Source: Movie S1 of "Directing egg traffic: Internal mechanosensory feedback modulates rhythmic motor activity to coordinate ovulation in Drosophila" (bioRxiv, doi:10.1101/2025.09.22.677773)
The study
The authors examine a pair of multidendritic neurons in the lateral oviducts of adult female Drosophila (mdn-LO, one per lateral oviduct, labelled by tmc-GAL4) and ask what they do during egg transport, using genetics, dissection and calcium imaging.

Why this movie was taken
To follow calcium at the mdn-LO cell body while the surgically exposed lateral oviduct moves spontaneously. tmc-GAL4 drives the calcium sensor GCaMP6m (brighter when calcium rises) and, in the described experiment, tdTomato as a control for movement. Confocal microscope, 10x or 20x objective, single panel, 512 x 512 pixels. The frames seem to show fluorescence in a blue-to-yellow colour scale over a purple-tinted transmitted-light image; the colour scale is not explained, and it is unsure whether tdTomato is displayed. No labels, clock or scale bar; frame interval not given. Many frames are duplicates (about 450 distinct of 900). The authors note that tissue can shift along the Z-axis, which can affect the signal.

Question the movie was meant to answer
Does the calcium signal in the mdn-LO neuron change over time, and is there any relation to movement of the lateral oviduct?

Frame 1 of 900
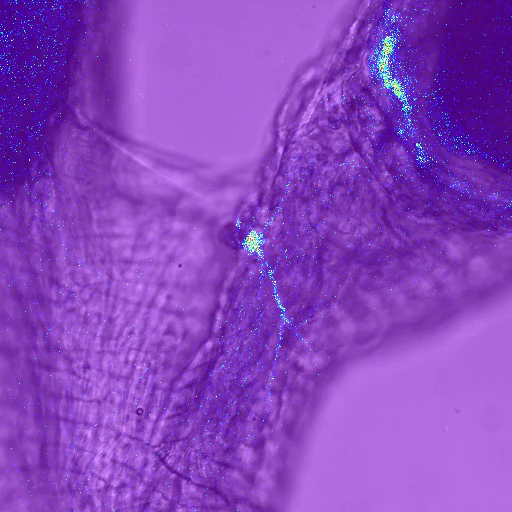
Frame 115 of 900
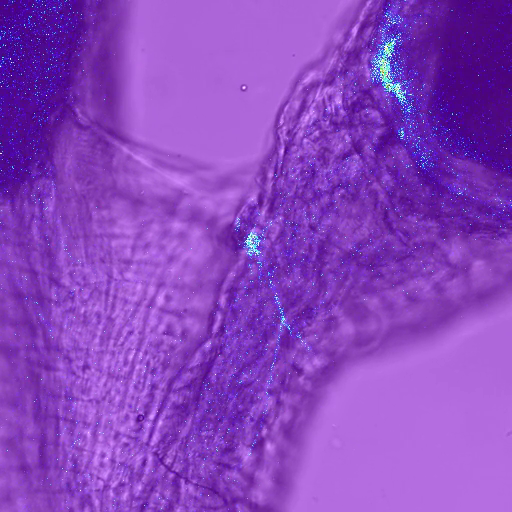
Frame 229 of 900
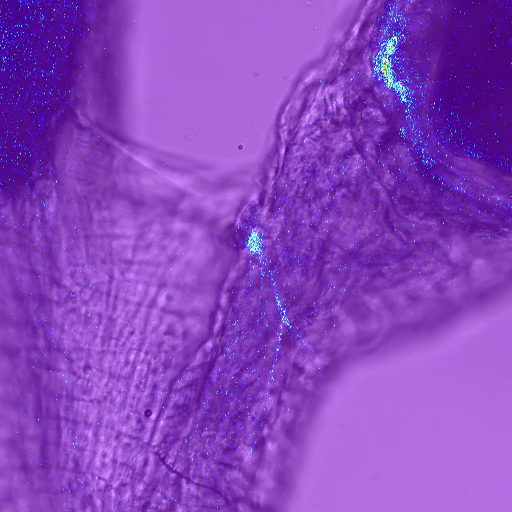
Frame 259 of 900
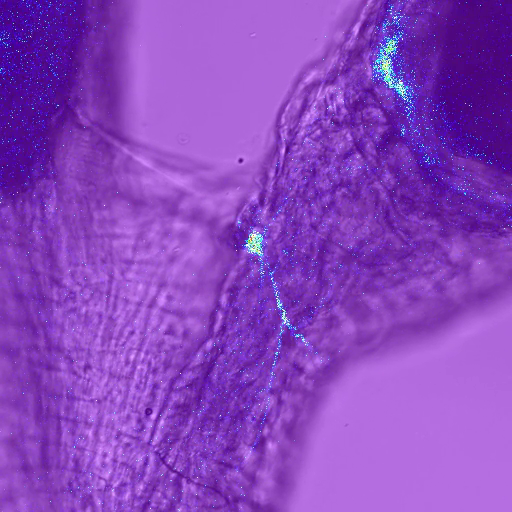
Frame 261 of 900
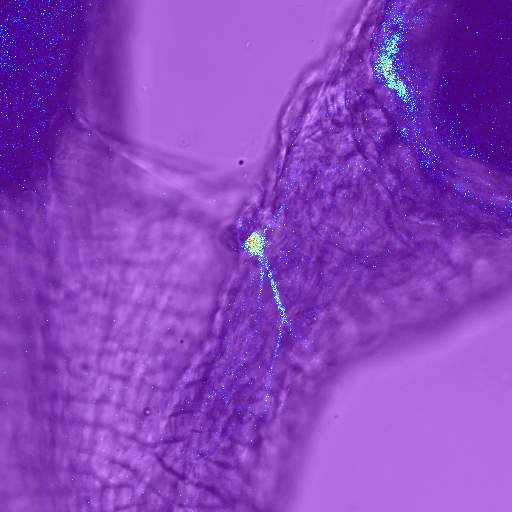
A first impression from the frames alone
A slow, cell-wide calcium rhythm continues through still and moving periods. Measured in the notes: GCaMP6m rises together in separate parts of one arbor at about 257, 305, 357, 405, 461, 519, 571, 623, 673, 729, 785, 835 and 877, mostly 42-58 frames apart. Several of these rises fall in a nearly still wall (305, 357, 519, 571, 623, 729), and the strand beside the ovary does not follow them. Inference: a pacemaker in the neuron, or a rhythmic neural, modulatory or muscle-tension input, could drive it. A purely movement-triggered sensory cell would not be expected to keep this spacing when nothing visibly moves. Isometric tension and contraction outside the view remain open.

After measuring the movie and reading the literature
Oviduct sensory neuron pulses without visible twitches
In one dissected fly, a nerve cell said to sense contractions of the egg duct brightens about every 22 seconds, and 5 of 12 regularly spaced rises came with no visible twitch of the duct wall, although very small movement or unseen tension was not ruled out.

mdn-LO is a paired sensory neuron on the fly lateral oviduct. The authors read this movie as calcium rising in phase with contraction. I asked whether the rises need movement. The deciding tests (muscle or tension record, nerve cut, muscle block) cannot be run here, and this is one cell in one animal.

The rises are real. GCaMP6m climbs together in soma, process and branches (r 0.93-0.99 in 281-375), and the co-varying pixels mainly trace the arbor; the ovary does not follow, the nearby strand follows weakly. Twelve peaks from frame 213 to 783 recur every 44-58 file frames, CV 0.08, but earlier spacing is irregular and the overall CV is 0.18. Fig 4B's time stamps imply about 22 s per cycle, 0.045 Hz (inference).

Five of the twelve peaks (305, 357, 519, 571, 621) have no flagged twitch within half a cycle. Displacement did not exceed a null there, but the early test was borderline (p=0.056), the detection limit was about 0.1-0.2 px early and 0.5 px later, and a slower shift measure at 357 and 519 was as large as at the twitch-bearing peak 213. The 727 rise failed the displacement test. 'No visible twitch' is shown; 'no movement' is not.

Movement is still related to the rhythm. Ten of 15 selected twitches lie near a peak, and both large movements start when a rise is due. Calcium leads the twitch in 3 of 8 cycles, lags in 4 and ties in 1, so order says nothing about cause.

The cause is untested. I favour rhythmic muscle tension, isometric or outside the field (50%); isolated tracts have myogenic bouts every 18-150 s. Central or modulatory input is next (20%): ILP7 neurons oscillate near 0.040 Hz and octopamine excites mdn-LO axons, though no ILP7 synapse onto mdn-LO was found. Small undetected movement gets 15%, a pacemaker 12%, artefact 3%. S2 axons show no such rhythm.

Much is already in print. Fig 4B plots this recording to 184 s with tdTomato, flat at 132 and 155 s (frames 305, 357) and spiking with GCaMP at earlier twitches. The published control therefore supports calcium for two of the five twitch-free rises; the other three have none. What is left is narrow: the text gives no period, movement trace or later half, and the paper's own trace contains rises without a visible contraction, so 'in phase with contraction' is incomplete for this cell.

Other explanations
1. Central or modulatory rhythm (ILP7 motor rhythm, octopamine) without muscle tension: about 20%. For: ILP7 oscillation about 0.040 Hz ex vivo against 0.045 Hz here; octopamine raises calcium in mdn-LO axons with the nerve cut. Against: the paper reports no ILP7 synapse onto mdn-LO; ILP7 rates spread widely in Fig 6G, so the match is loose; whether the nerve was intact in S1 is not stated.
2. Small local movement below or near detection, purely movement-triggered: about 15%. For: borderline test at 285-369, positive at 681-763, slow tile shift at 357 and 519 as large as at twitch event 213. Against: no consistent direction across events; calcium rises without twitches are comparable in size to those with them.
3. Pacemaker within mdn-LO: about 12%. For: synchronous, regular. Against: untested; no such rhythm in S2 axons.
4. Focus shift or motion artefact for the still rises: about 3%. Against: tdTomato is flat at the 132 and 155 s rises (2 of the 5 still rises; the other 3 have no tdTomato); ovary does not follow. For: sharpness correlates with calcium at 0.14-0.47, strand at 0.48 early, and sharp spikes at about 60, 68-75, 92, 95, 106, 113 s appear in both channels at twitches.

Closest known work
Source preprint Fig 4B and Fig 6 (opened): same recording and its early rhythm; attributed to contraction; ILP7 neurons oscillate at a similar rate. Nearest other paper opened: PMC1526757 (passages): isolated fly tract has independent myogenic rhythms; sheath bouts 1.1/min, every 0.3-2.5 min; spermatheca 1.5/min; oviduct contractions 1-2 s. Same: slow spontaneous tract rhythm that could drive a tension sensor. Differs: no sensory neuron or calcium. PMC11327148 (opened passages): two octopaminergic tract neurons nearly silent at baseline; stimulation drives lateral oviduct contraction; no mdn-LO recording. PMC4223655 (Gou 2014): tried, not in the open collection, so unread. PMC3396843, PMC7396567: search openings only. 10 searches found no spontaneous calcium rhythm in a fly oviduct sensory neuron. Left as new: 5 of 12 rises without a twitch, the spacing, and its continuation past the plotted part.

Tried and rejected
Artefact checks: sharpness, ovary and strand, published tdTomato. First motion test on unmasked transmitted light gave |r| about 0.6, partly near the neuron, with no null; replaced by a masked test with null and injected movement. First long window (489-759) rejected: a twitch and slow recovery masked a 0.1 px injection (r 0.15). Identical repeated frames: none among the 450 kept. Withdrawn from my first version: 463 as twitch-free (475 is flagged), and calcium leading movement 'in several cycles' (3 of 8 lead, 4 of 8 lag). Axonal rhythm: not found in S2, weak uncorrected hit in one S3 ROI.

